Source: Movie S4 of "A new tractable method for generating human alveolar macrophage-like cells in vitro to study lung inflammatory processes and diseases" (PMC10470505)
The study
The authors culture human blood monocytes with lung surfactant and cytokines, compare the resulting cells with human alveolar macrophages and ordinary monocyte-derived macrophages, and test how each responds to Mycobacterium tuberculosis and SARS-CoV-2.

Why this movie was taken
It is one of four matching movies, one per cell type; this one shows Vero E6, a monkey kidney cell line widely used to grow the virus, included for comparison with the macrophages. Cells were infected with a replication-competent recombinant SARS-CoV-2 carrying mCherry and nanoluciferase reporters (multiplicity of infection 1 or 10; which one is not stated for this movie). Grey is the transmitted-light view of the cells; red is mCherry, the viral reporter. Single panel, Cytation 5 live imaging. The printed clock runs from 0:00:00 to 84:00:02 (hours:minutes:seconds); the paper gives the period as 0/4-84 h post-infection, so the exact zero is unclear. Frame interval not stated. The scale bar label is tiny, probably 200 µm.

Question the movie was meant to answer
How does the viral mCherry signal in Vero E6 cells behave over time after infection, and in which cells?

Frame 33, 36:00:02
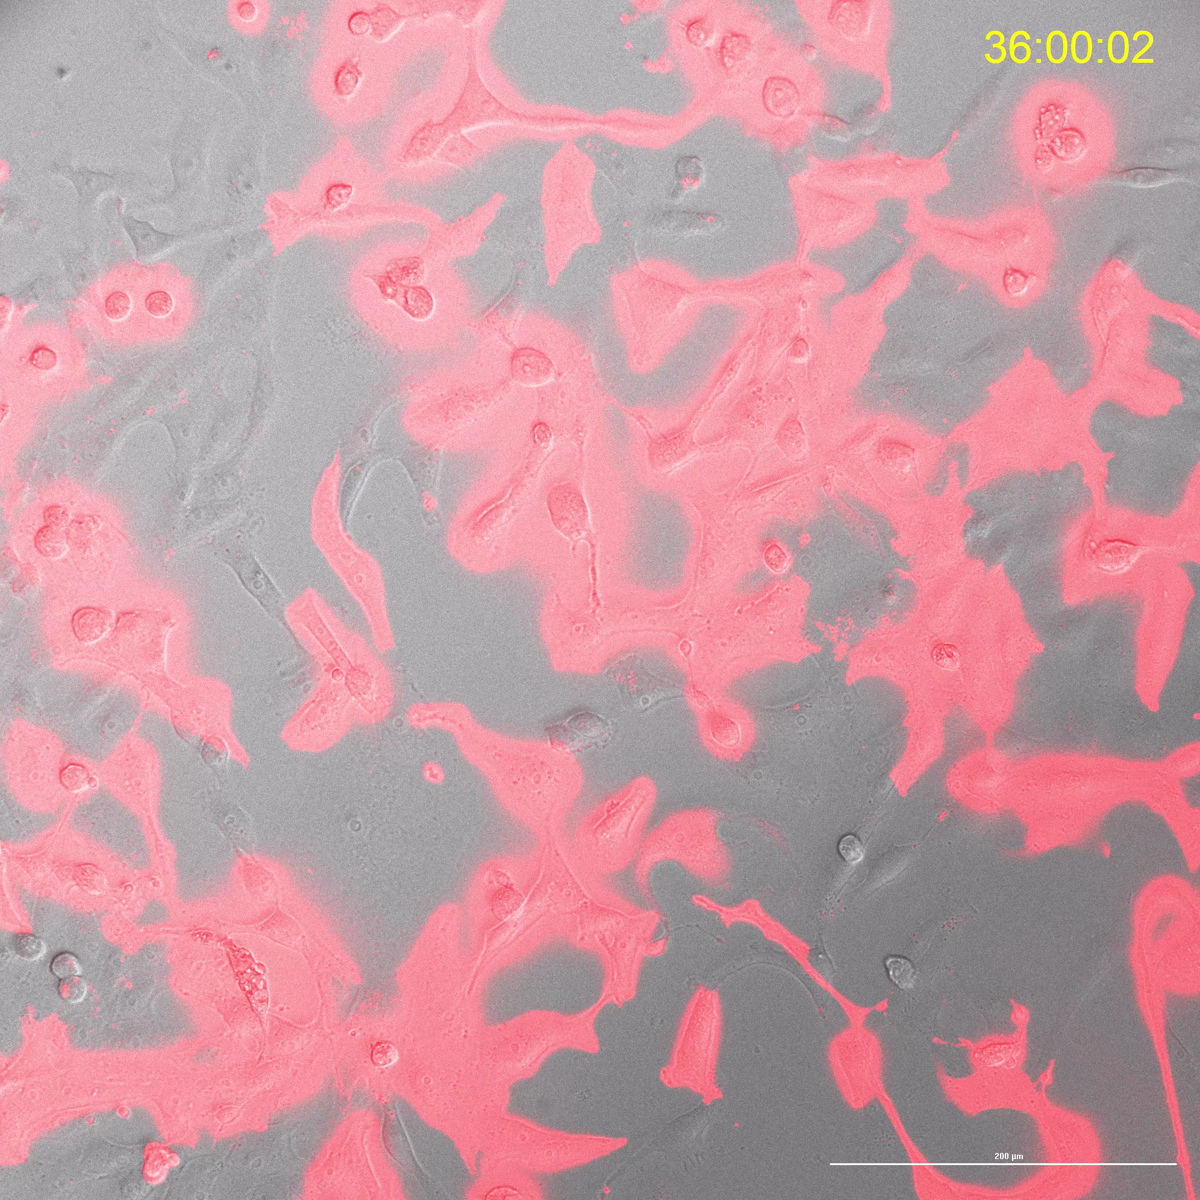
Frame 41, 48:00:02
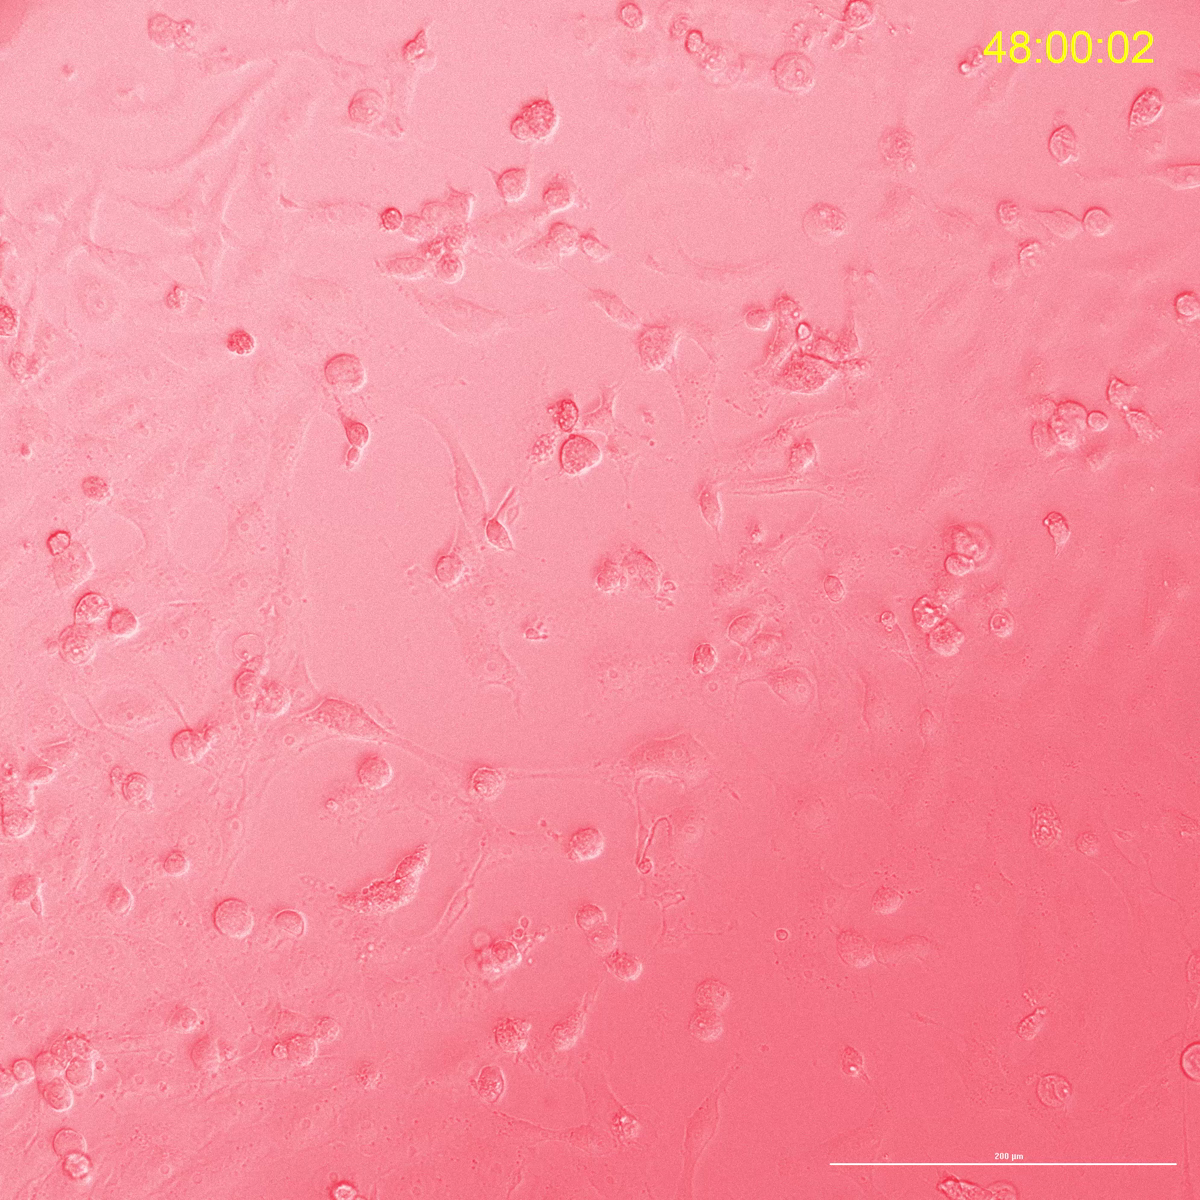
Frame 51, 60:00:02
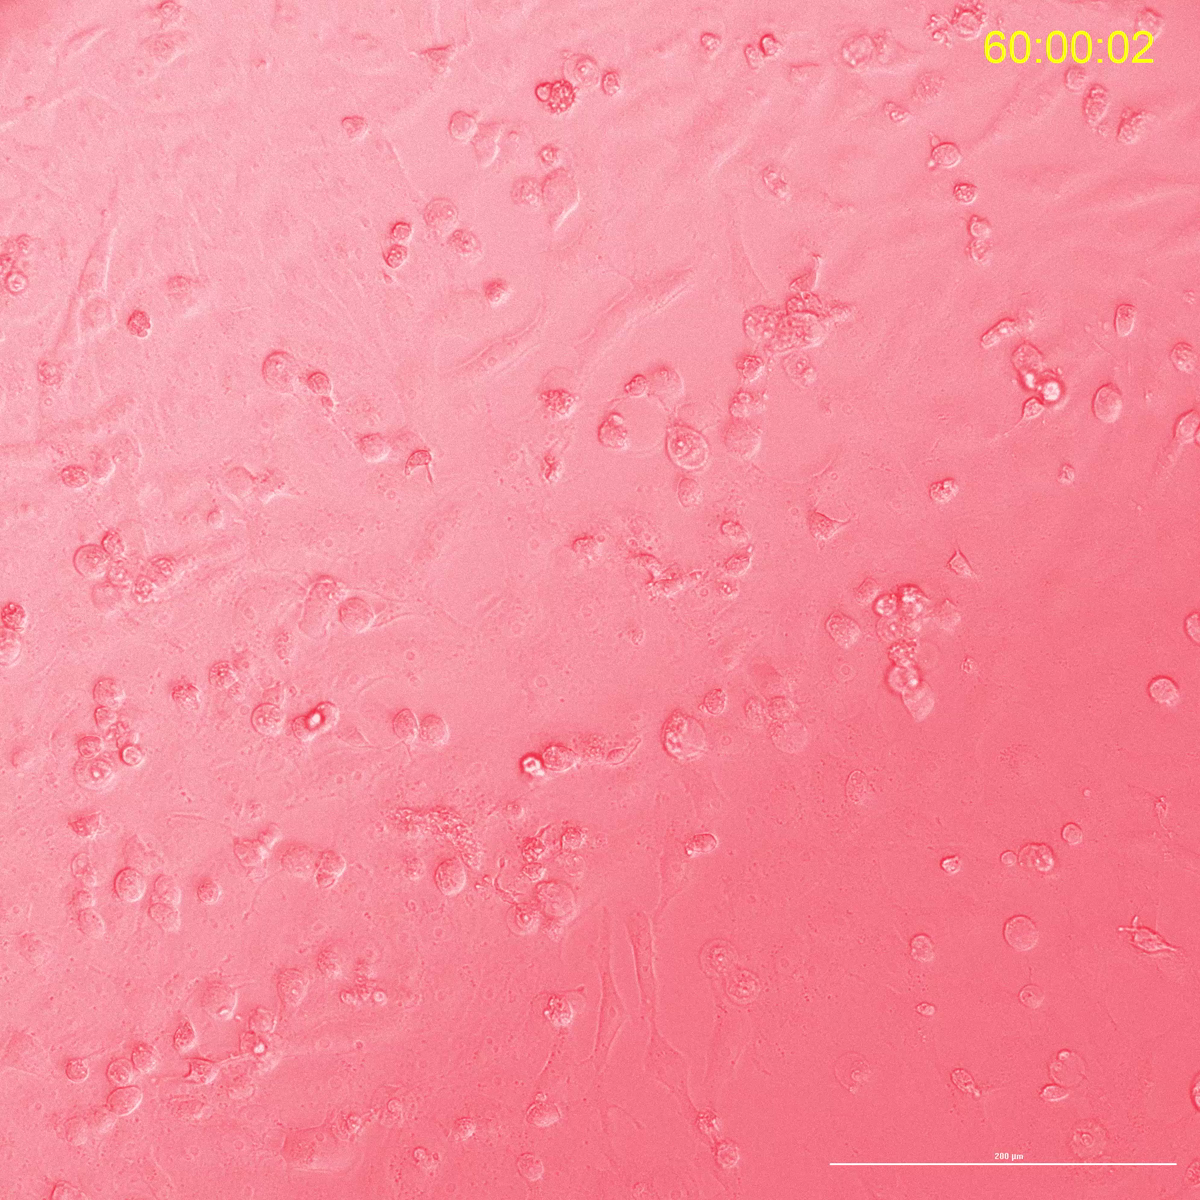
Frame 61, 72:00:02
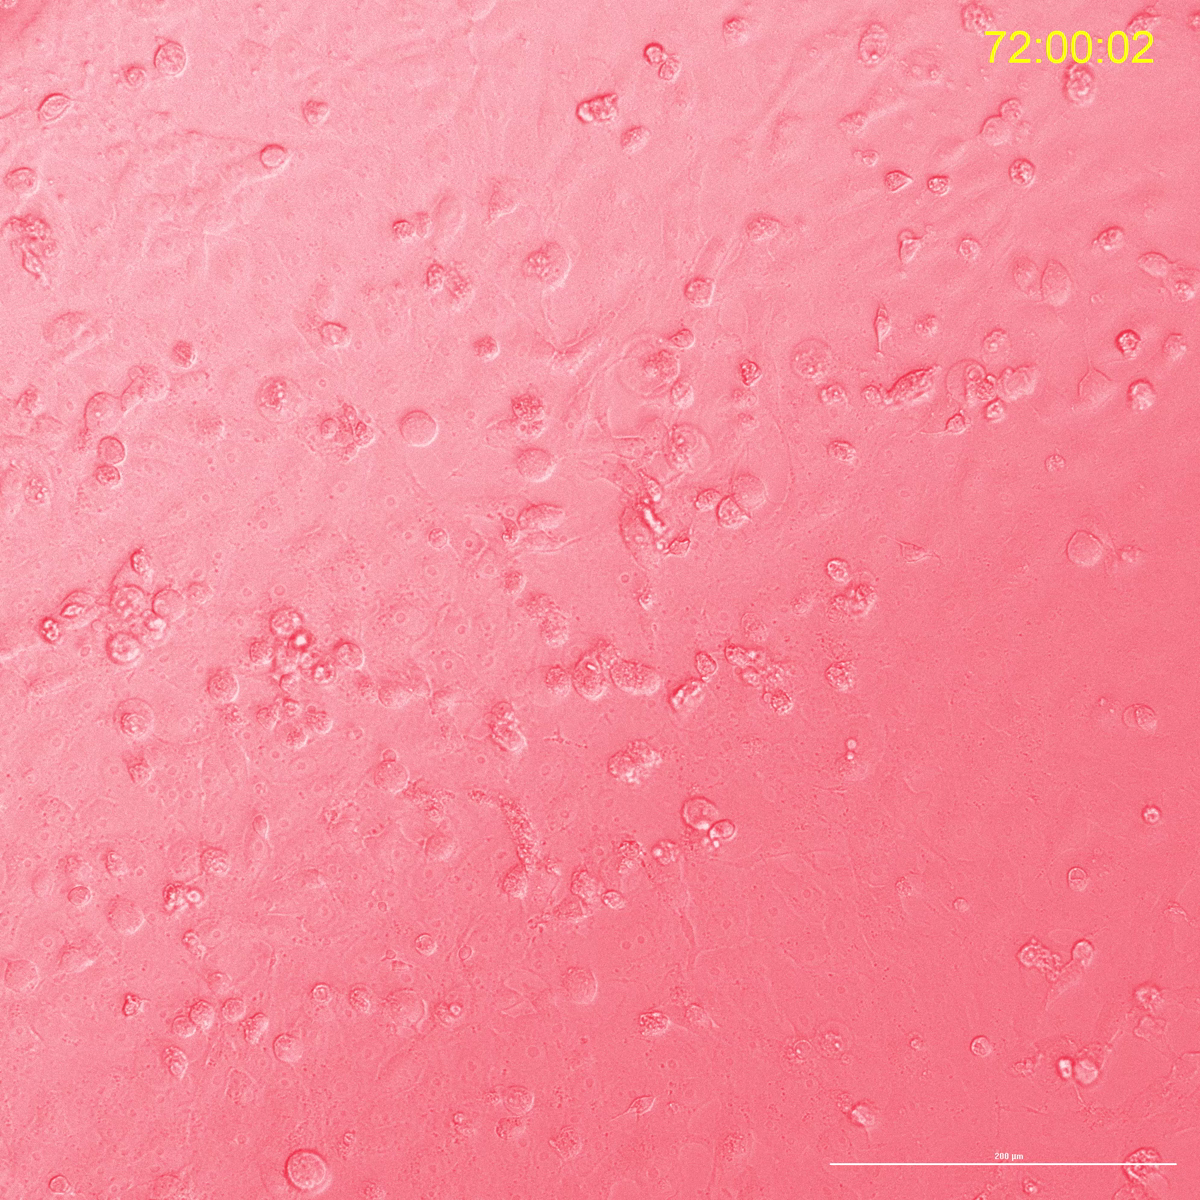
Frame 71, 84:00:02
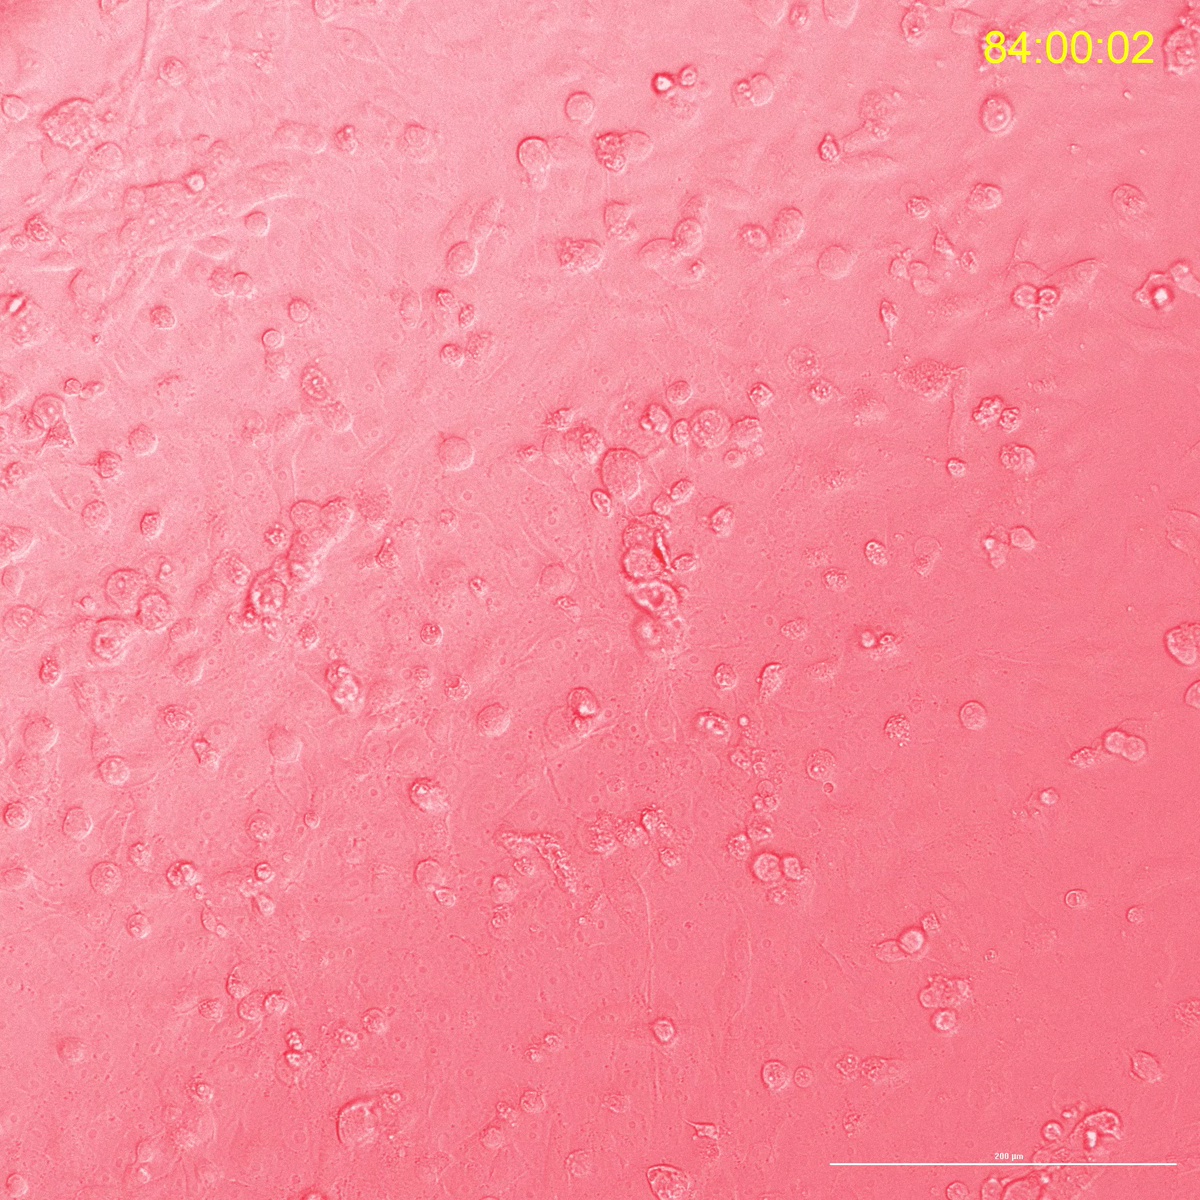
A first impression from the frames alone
Flat Vero cells rebuild a nearly continuous sheet after the cytopathic collapse. Seen: ground that is smooth and bare at 48 h holds flat cells with nucleoli and joined margins at 60-72 h, and keeps that cover at 84 h; bare substrate falls from about a sixth of the field to a few percent. Known: Vero E6 is highly permissive and lacks type I interferon genes, so little survival is expected in a spreading infection. Inference: living cells spread, moved or divided into the gap while virus was abundant. They could be never infected, poorly susceptible (for example low ACE2), protected by interferon lambda, carrying defective genomes, or infected without collapsing. Saturated mCherry hides which.

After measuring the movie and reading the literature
Infected kidney cells close gaps while others round
In one coronavirus-infected monkey kidney culture, flat cells filled two measured gaps between 48 and 72 hours; part of this ground had opened just before, but the field as a whole started sparse and had not clearly collapsed, so continued growth is the likeliest, untested, explanation.

The claim that flat Vero cells rebuild a sheet after viral collapse could not be tested for its cause: there is no viability stain, no unsaturated reporter after 48 h, no uninfected Vero movie, and images are 12 h apart. The pixels support only part of it.

Gap filling is seen in 2 of 2 measured patches, in one field of one movie. The green channel keeps the transmitted-light view readable. At 48 h the central patch is 71% smooth, with sharp cells beside it; at 60 h it is 0% smooth. The lower patch goes from 39% to 1% by 72 h. Zooms show flat cells with nucleoli and, at 72 h, polygonal margins.

A field-wide collapse beforehand is not shown. The field starts sparse, at most about 70% smooth at 0 h, and falls to 11-20% by 36 h. At 48 h a fixed threshold gives a rise to 18%, whereas scaling to each image's noise gives a fall to 17%. The nucleolus index rises from 16 to 112 over the movie. Rough, rounded material rises from 0.4 to 22% of the area, so rounding and filling go on together.

Several measurements cut the other way. The central patch was only 22% smooth at 36 h, then 71% at 48 h, so cells there did retract, move away or die shortly before refilling. The nucleolus index is flat from 48 to 60 h, undercounts, and has an inverted control of up to 32. Rounded material also adds texture and may account for part of the falling smooth area. The field could not be registered after 36 h.

The best reading is an initially sparse culture extending its flat cover, with local losses, during a slow-starting infection: about 2% of the area is red in the first two images and 24% at 24 h, and many flat cells lie outside the red outlines at 24 h. The supplement labels the movie MOI 1 and says monolayers were confluent, unlike this field. Whether the filling cells are uninfected, newly infected or resistant is untested, as is whether they spread, migrate or divide.

The paper plots only mCherry (Fig. 8D-E, Fig. S6D), and the passages read do not describe Vero cover or survival. The nearest opened paper grew Vero E6 survivors to confluence in a knockout screen. What remains new is small: a coarse view of filling alongside rounding. The practical lesson is that late whole-well mCherry here does not show which cells are infected or alive.

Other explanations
Not mutually exclusive; percentages are judgements.
1. Infected but still flat cells spread into the gap before rounding (about 45%). For: at 24 h many red cells are flat. Against: many red cells look thin or retracted at 36 h. Untestable after 48 h.
2. Local recovery after loss, by a poorly susceptible or persistently infected subpopulation (about 15%). For: central patch clears at 36-48 h then fills; flat cover persists at 84 h. Against: ordinary retraction and movement would do the same; no rechallenge, viability or ACE2 data.
3. Stage shift between images (about 12%). For: common shift not measurable after 36 h. Against: local match of about 10 px at 24-36 h, an elongated granular body in a similar place at 60-84 h. A shift could produce the patch changes but not easily the field-wide trend.
4. Thin or out-of-focus cells already in the 48 h gap (about 5%). Against: sharp cells with nucleoli beside and inside it, texture near noise floor.
5. Dead flattened remnants or settled debris (about 8%). Against: nucleoli and margins at 72 h; viability unknown. Rounded material does raise the texture measure.
6. One syncytial sheet (about 5%). Against: polygonal margins at 72 h in the lower patch.

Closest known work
Nearest, PMC8792531 (opened): Vero E6 carrying a knockout library reached about 60% visible cytopathic effect with SARS-CoV-2 and survivors were expanded to confluence and reinfected. Same: Vero E6 survivors expand after infection. Differs: edited, selected pool; no imaging of gaps. Left as new: only a 12-hourly view of gap filling alongside rounding in one unedited culture.
PMC9603146 (opened): same type of reporter virus in Vero E6 at MOI 0.01; mCherry rises to 72 h, lightly reduced at 96 h, attributed to cytopathic effect; passages read mention no gap filling.
PMC8431154 (opened): Vero E6 at day 7 show rounding, detachment and fewer adherent cells; later net loss, no regrowth.
PMC7654748 (opened): severe cytopathic effect in Vero E6; passages read do not treat survivors.
Seen only as search results: PMC11998510, PMC7509824.

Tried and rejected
Global phase correlation, with and without fixed-pattern removal: zero-shift peak came from fixed pattern, no reliable shift left. Patch matching: a check printed nothing; the rerun beat the flipped control but gave no common displacement. First texture measure was dominated by pixel noise; replaced by a smoothed measure on averaged frames and a noise-scaled one. Nucleolus detector undercounts and has a sizeable inverted control, so index only. Late mCherry contrast could not be recovered. Nine literature searches found no report of this gap filling. My earlier statement that the 48 h gap was bare throughout 0-36 h, and that the sheet 'never collapsed', was too strong and is withdrawn: the central patch was mostly textured at 36 h.

